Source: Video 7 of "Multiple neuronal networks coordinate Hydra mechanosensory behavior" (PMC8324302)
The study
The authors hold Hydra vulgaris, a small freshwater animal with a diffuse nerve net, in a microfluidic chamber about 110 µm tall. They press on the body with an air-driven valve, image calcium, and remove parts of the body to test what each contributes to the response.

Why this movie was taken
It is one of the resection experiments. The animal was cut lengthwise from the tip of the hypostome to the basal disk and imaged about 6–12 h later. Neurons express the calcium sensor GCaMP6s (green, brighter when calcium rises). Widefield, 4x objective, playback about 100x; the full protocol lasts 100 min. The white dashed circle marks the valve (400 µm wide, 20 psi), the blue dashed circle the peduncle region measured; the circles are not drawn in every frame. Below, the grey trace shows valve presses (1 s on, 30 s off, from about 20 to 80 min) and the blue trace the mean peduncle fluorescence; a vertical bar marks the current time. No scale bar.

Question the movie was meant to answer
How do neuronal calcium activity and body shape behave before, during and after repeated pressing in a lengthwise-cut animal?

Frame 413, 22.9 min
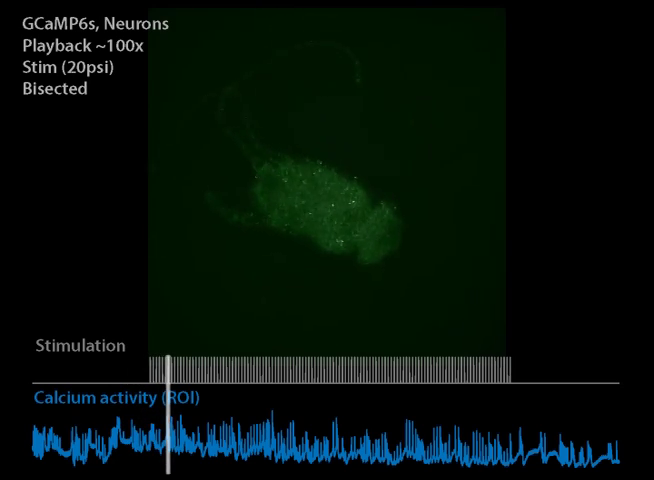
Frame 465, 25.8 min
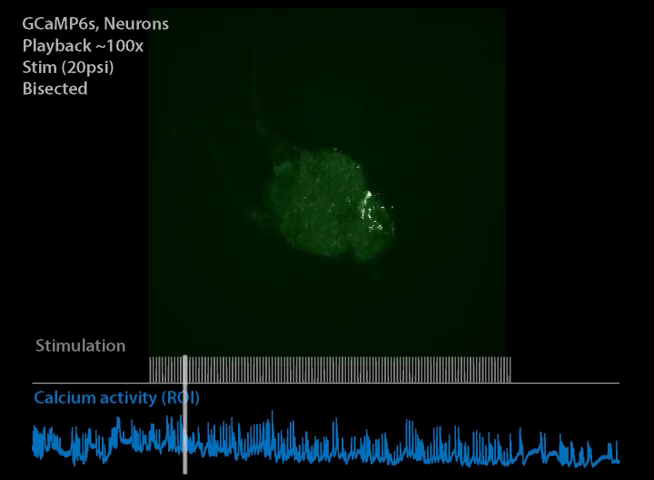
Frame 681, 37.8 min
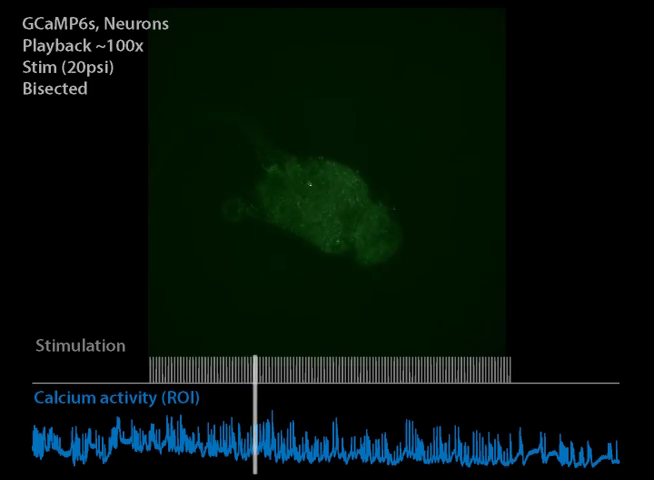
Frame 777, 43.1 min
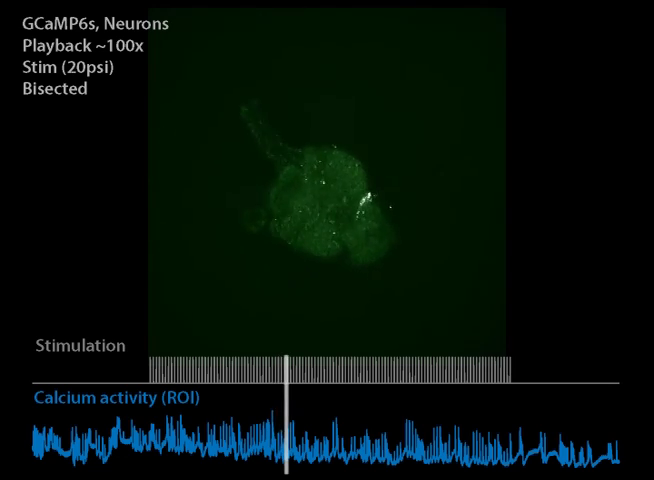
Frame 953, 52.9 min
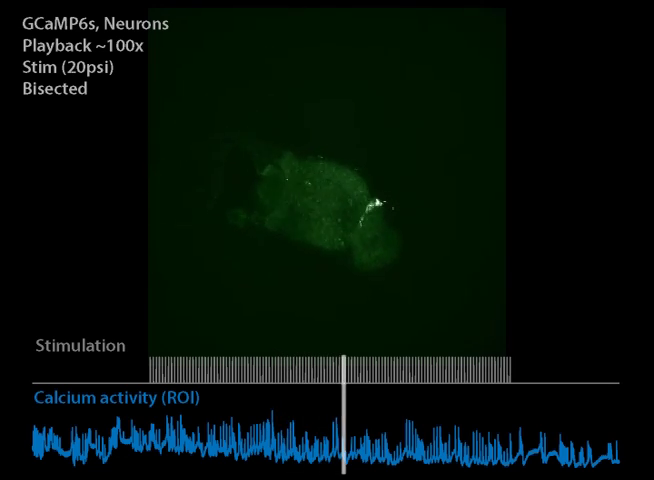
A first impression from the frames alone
Touch fails mainly when the half-animal is quiet and elongated, and responses return as a press-spaced run. Peduncle neurons are lit in 30 of 35 frames taken within about 4 s after a press. Three of the five failures (22.2, 61.8 and 63.3 min) fall in quiet, elongated lulls. The second lull ends with three tall trace spikes from about 63.8 min, spaced roughly like the presses, followed by smaller ones. A net whose excitability depends on body state, with the first successful touch priming the next, would explain both the failures and the return. An equally good explanation is mechanical: a narrower, longer body puts less tissue under the valve, so the stimulus itself is weaker.

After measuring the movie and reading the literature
Touch failures do not track body length
In one lengthwise-cut Hydra pressed every 31 seconds, peduncle neurons failed to look lit about as often when the body was long (2 of 13 presses) as when it was short (4 of 23), and two or three of those six failures were pictures taken after the brief flash had faded.

The first reader proposed that touch fails mainly when the half-animal is quiet and elongated. The decisive test, scoring every press at full frame rate, cannot be run here: one frame is kept per 13.3 s. What can be counted does not support the idea.

I built a press clock from five frames in which the disc under the valve darkens. The paper shows the same dimming during presses. Presses come every 31.18 s, the period of the peduncle signal. Within 4 s of a press 29-30 of 34 frames are lit, reproducing the reader's rate.

Over 36 press frames, elongated presses were lit 11 of 13 times and the rest 19 of 23. Presses after at least 80 s of quiet were lit 10 of 12 times, the rest 20 of 24. Presses both elongated and quiet were lit 7 of 8 times. Tissue over the valve did not differ between failures and successes.

Delay matters more. Frames under 2.5 s are lit 20 of 20, later ones 10 of 16, and brightness falls with delay (rho -0.61). The paper's averaged peduncle transient also decays over these seconds. Two cautions apply. I chose the cut after seeing the data, and delay is tied to recording epoch, so neither named lull was sampled early.

The trace then divides the six failures. At 61.7 and 68.0 min a spike is present; 23.3 min is ambiguous; 27.9, 29.5 and 63.3 min show none and are probably real misses. Only 63.3 is elongated. A cruder count over all 119 presses leans the other way: 2 of 31 elongated presses missed against 1 of 88, p=0.17, using a measure that barely separates presses from gaps. A modest state effect therefore remains possible.

The press-spaced run is real but started earlier: small growing spikes at 61.7, 62.2 and 62.8 min, a miss at 63.3, then tall spikes at 63.8-64.8 min. The tall ones came at greatest elongation and lowest valve overlap, against both the elongation and mechanical accounts. Priming rests on one interrupted episode.

Other movies cannot test lull failure. Press locking is clear in headless Video 9, weak in whole Video 3, and absent at this period in unstimulated Video 6.

The paper plots a response of about 0.9 in bisected animals but, as far as I read, does not sort presses by body state. Seen: no link between failure and elongation in 36 presses of one animal. Untested: why the few true misses occur.

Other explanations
1. State-dependent excitability. For: 63.3 and perhaps 22.2 min are missed in elongating lulls; 29.5 min is missed at the end of a quiet trace stretch; small spikes at 61.7-62.8; trace odds ratio 6. Against: 7 of 8 frames both elongated and quiet are lit, 5 of 5 when sampled early; 27.9 and 29.5 min misses are not elongated; tallest spikes at greatest elongation. The needed full-rate test could not be run. About 20%.
2. Weaker stimulus from less tissue under the valve. For: overlap falls to 0.75-0.87 late in the second lull. Against: median overlap 0.98 in failures, 0.96 in successes, p=0.85; tall responses at overlap 0.75-0.82. Tissue height not measurable. About 5%.
3. Priming by a first success. For: growing press-spaced spikes. Against: a miss at 63.3 min interrupts them; one episode. Headless Video 9 hits cluster (45 transitions against 58 shuffled, p=0.01), but that fit used 31.38 s instead of 31.18 s and includes spontaneous pulses. About 5%.
4. Peduncle moving within a fixed measuring region or focus. For: the baseline rises with elongation. It could change spike height, and could hide a small pulse. About 10%.

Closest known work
PMC8324302 (opened): nearest. Same preparation and presses; near-ceiling bisected response, brief peduncle transient. Not in it, as far as read: press outcome by momentary body state. PMC7452734 (opened by keyword): separate contraction-burst and elongation circuits and a proposed elongation-contraction cycle with mechanoreceptor feedback; spontaneous activity, no presses. PMC8144215, PMC3882753, PMC11449437 (not opened, abstracts only): contraction neurons, innexin-2, satiety-dependent phototaxis. Four searches found no study of touch response by body length in the open index; older Hydra electrophysiology may lie outside it. What is left as new here is only a null count in one animal.

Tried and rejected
My first version said most failures were late frames; the trace check of all six supports only two clearly and one ambiguously, so the claim was narrowed. Also rejected: body mask that included the stimulus bar; drawn ticks as clock, 12-15 s off; disc-versus-annulus press detector, no consistent phase; trace-top prominence, 36 press against 31 anti-phase positions of 101; ink thickness as a firm per-press score.

